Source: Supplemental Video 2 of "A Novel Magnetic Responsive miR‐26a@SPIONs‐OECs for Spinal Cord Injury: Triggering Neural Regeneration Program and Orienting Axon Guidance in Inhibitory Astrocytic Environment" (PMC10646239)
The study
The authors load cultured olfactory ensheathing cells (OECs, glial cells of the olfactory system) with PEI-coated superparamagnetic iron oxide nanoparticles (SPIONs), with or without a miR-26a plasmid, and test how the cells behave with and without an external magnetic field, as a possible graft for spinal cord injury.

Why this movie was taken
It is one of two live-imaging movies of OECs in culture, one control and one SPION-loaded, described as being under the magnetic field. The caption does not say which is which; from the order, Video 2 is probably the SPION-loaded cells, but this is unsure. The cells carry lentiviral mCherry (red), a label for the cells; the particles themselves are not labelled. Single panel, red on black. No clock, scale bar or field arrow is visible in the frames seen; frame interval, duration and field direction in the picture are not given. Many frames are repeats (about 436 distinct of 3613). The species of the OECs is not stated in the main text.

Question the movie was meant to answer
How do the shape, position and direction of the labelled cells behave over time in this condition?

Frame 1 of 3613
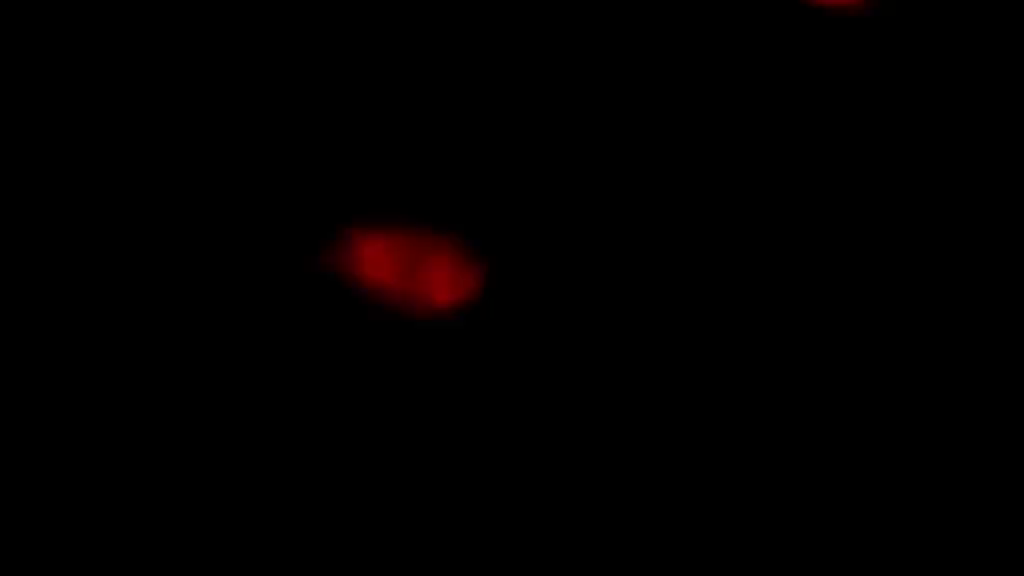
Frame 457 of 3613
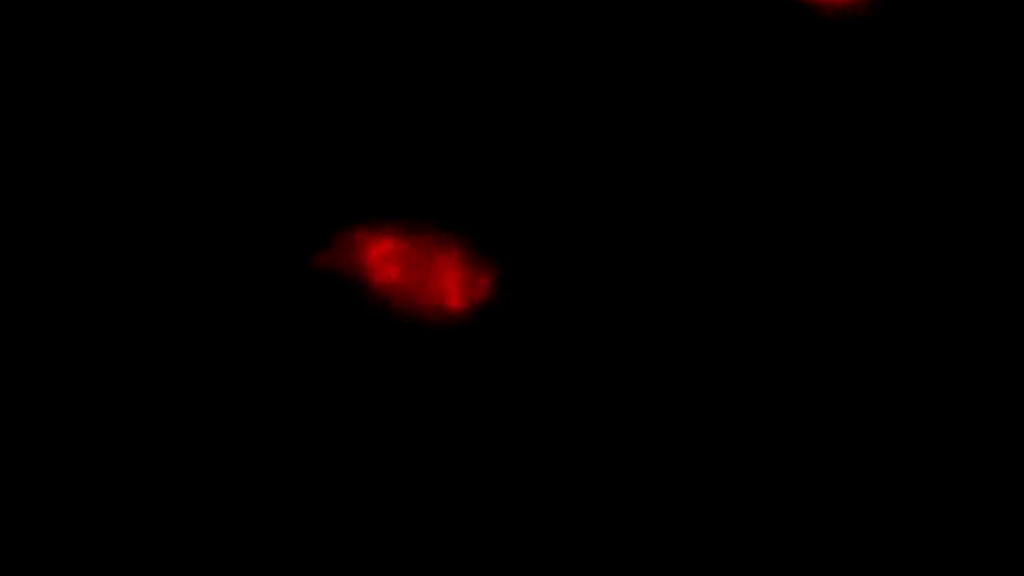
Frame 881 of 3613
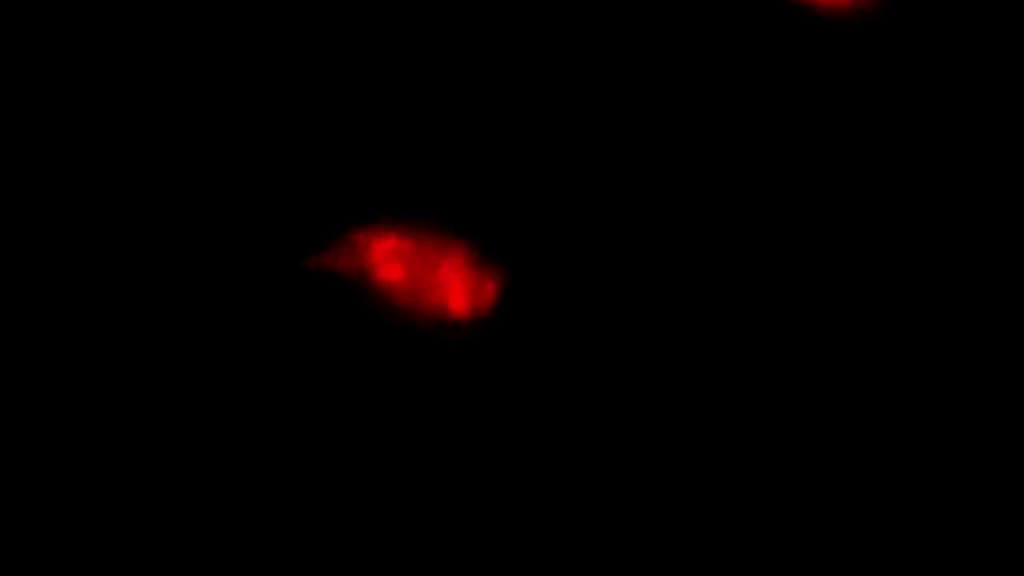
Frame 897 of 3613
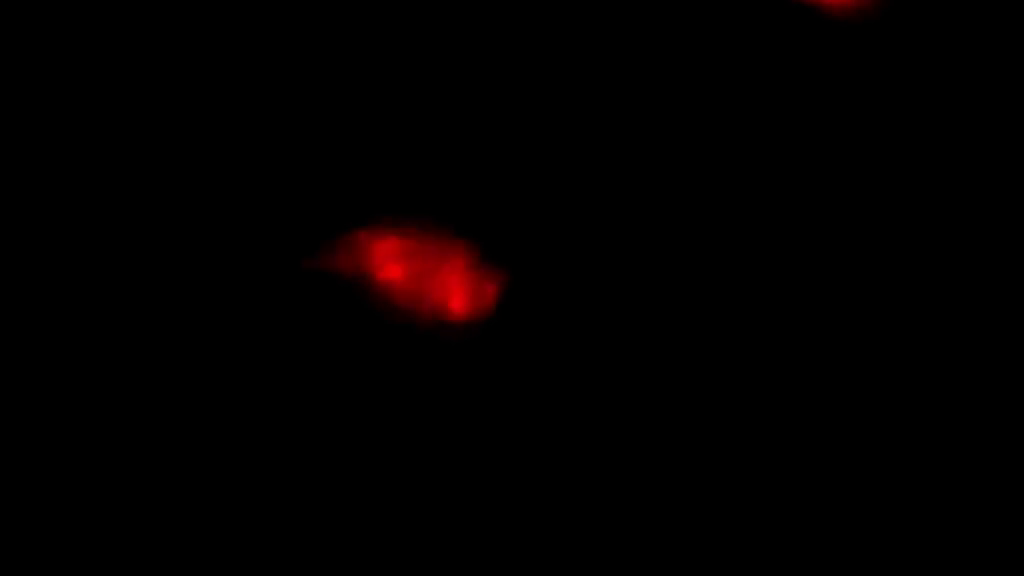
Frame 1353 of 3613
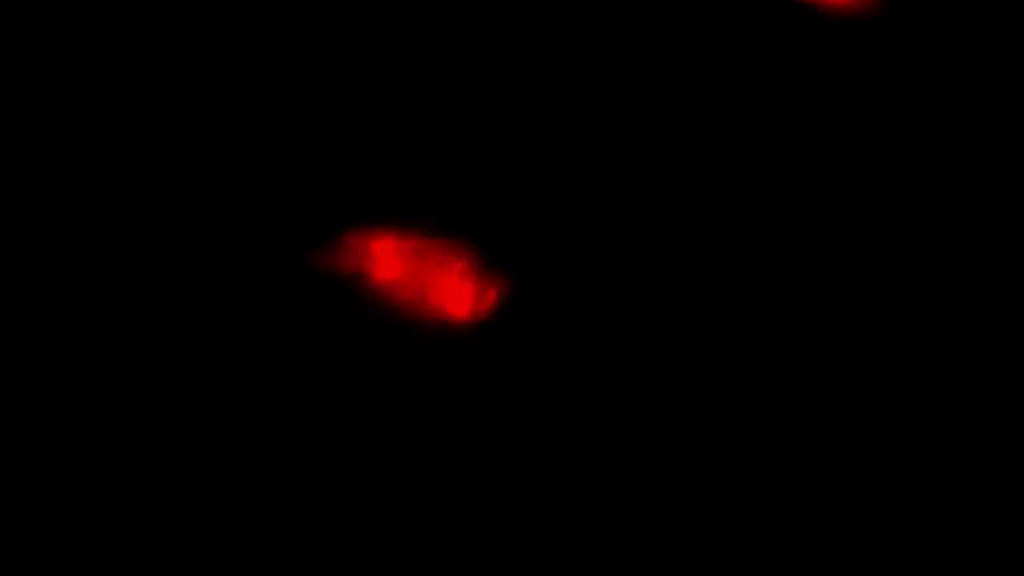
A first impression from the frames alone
Two lobes present from the start separate to about twice their spacing and may be two cells. Seen: both lobes can be followed from the compact state, with nearly constant spacing until after about frame 1353. They later move apart until only a narrow, dimmer but still labelled waist joins them. Each lobe ends with one process on its outer side. Established: soluble mCherry generally looks brighter where a cell is thicker, often around the nucleus. Inference: this could be a binucleate cell, a late-separating daughter pair or two touching cells, each polarizing away from the other. If it is two cells, the bipolar spindle and the fourfold length are not the shape of one OEC, which changes the answer to the movie's question.

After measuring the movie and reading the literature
Two bright lobes separate; cell number unknown
One stretching olfactory glial object starts with two bright patches and ends as two lobes roughly twice as far apart joined by a thin waist, but the film is overexposed, is cut partway and has no nuclear label, so it cannot show whether the lobes are the original patches or whether this is one cell or two.

Cell number cannot be tested here: there is no nuclear or membrane label, no transmitted light, and one SPION-loaded object in one movie. Figure 1L identifies it.

What is seen: two bright patches, 66-70 px apart through frame 1366, flank a dim gap well above noise. At the end two lobes lie 140-149 px apart, joined by a labelled waist 17 px wide, with one process on each outer side. Doubling holds for lobe centroids; local peaks give about 1.5-fold.

The first reader's claim that the patches can be followed throughout is not confirmed. Half the body is saturated by frame 2010, a cut follows at 2010->2017, and the ridge gap is mostly lost again from about 2370 to 3508.

On re-checking I withdraw my first reading. After the cut the ridge gap and the lower-edge notch are displaced, notch to the right in 43 of 43 frames that show both, median 24 px. I took this to mean that the waist forms beside the early gap. But tested row by row, the dim valley leans across the body and reaches the notch; a fitted line leans in 52 of 52 decoded frames. The notch then moves without a break into the waist. One persisting oblique border is therefore allowed, which favours the two-cell reading. The valley is stepped, and about a quarter of rows have more than one valley, so it is not proved.

One measurement still goes the other way. Signal left of the leaning line is about 47% before and after the cut, but 60% left of the final waist, and the lean reverses. If the lobes were two sealed units with conserved label, the share should hold. Saturation, unequal spreading and clipping at the picture border weaken this test. The smaller footprint than Video 1 is weak because zoom is unknown.

I put one unevenly thinning OEC at about 50% and two cells at about 40%. The single-cell shape is of a known class: cultured OECs are largely bipolar and translocate their soma, and magnetised OECs move toward a magnet.

Video 1 shows no waist (0 of 1), but it has close multiple maxima in one spreading body. With one object, nothing can be said about the field or particles as cause.

The paper prints the stills without comment on lobes. Nuclear and membrane labels with unsaturated exposure would decide. The use of this finding is a caution: do not measure this object as one cell until its nuclei are counted.

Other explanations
(1) Two cells, touching or late-separating daughters: about 40%, raised after checks. For: gap, oblique valley, notch and waist can be one border; two patches from frame 1; opposite single processes; narrowing to 17 px. Against: 47% to 60% share change and reversal of lean; no rounding or cleavage filmed; small footprint. (2) One binucleate cell: about 7%; same picture, no nuclear count. (3) Display saturation or compression alone: about 3%. Flat lobes are exaggerated, but the post-cut notch is present at four thresholds and the waist is in the outline. Frames 2920-2927 are corrupt and 2010->2017 is a cut; neither makes the waist.

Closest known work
Nearest for the manipulation: PMC3709706 (passages read): magnetised OECs move toward a magnet and keep morphology; same cell and manipulation, no lobe tracking in the passages. Nearest for the shape: PMC4216124 (passages read): time-lapse of mouse OECs, largely bipolar with a long process; no waist in the passages. PMC5498622 (passages read): OEC soma translocation with leading and trailing processes; no magnet. PMC5368970 (passages read): SPION-loaded Schwann cells, population endpoints. PMC7002012 (passages read): multinucleated OECs after infection, a different cause. PMC5823655 (not opened; abstract opening): tension-driven abscission, a lead only. Left as new: only the description of one object whose lobes separate about twofold; no new mechanism.

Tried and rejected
My first claim, that the waist forms beside rather than at the early gap: withdrawn, because the valley leans from gap to notch. Minimum-cost valley path: failed, it ran to the window edge except at the end frames; not used. Valley row test before the cut: lean is weak, slope 0.23, above 0.3 in 12 of 50 frames. Smoothed blob maxima in saturated frames: unreliable. Saturated components at 3550-3571: merged or fragmented, so only 3592-3613 used. Total red as conserved mass: rejected, it rises about threefold and drops at the cut. First crop missed the cell, repeated. Video 1 as size control: weak, zoom unknown. Limited searches gave no direct match.

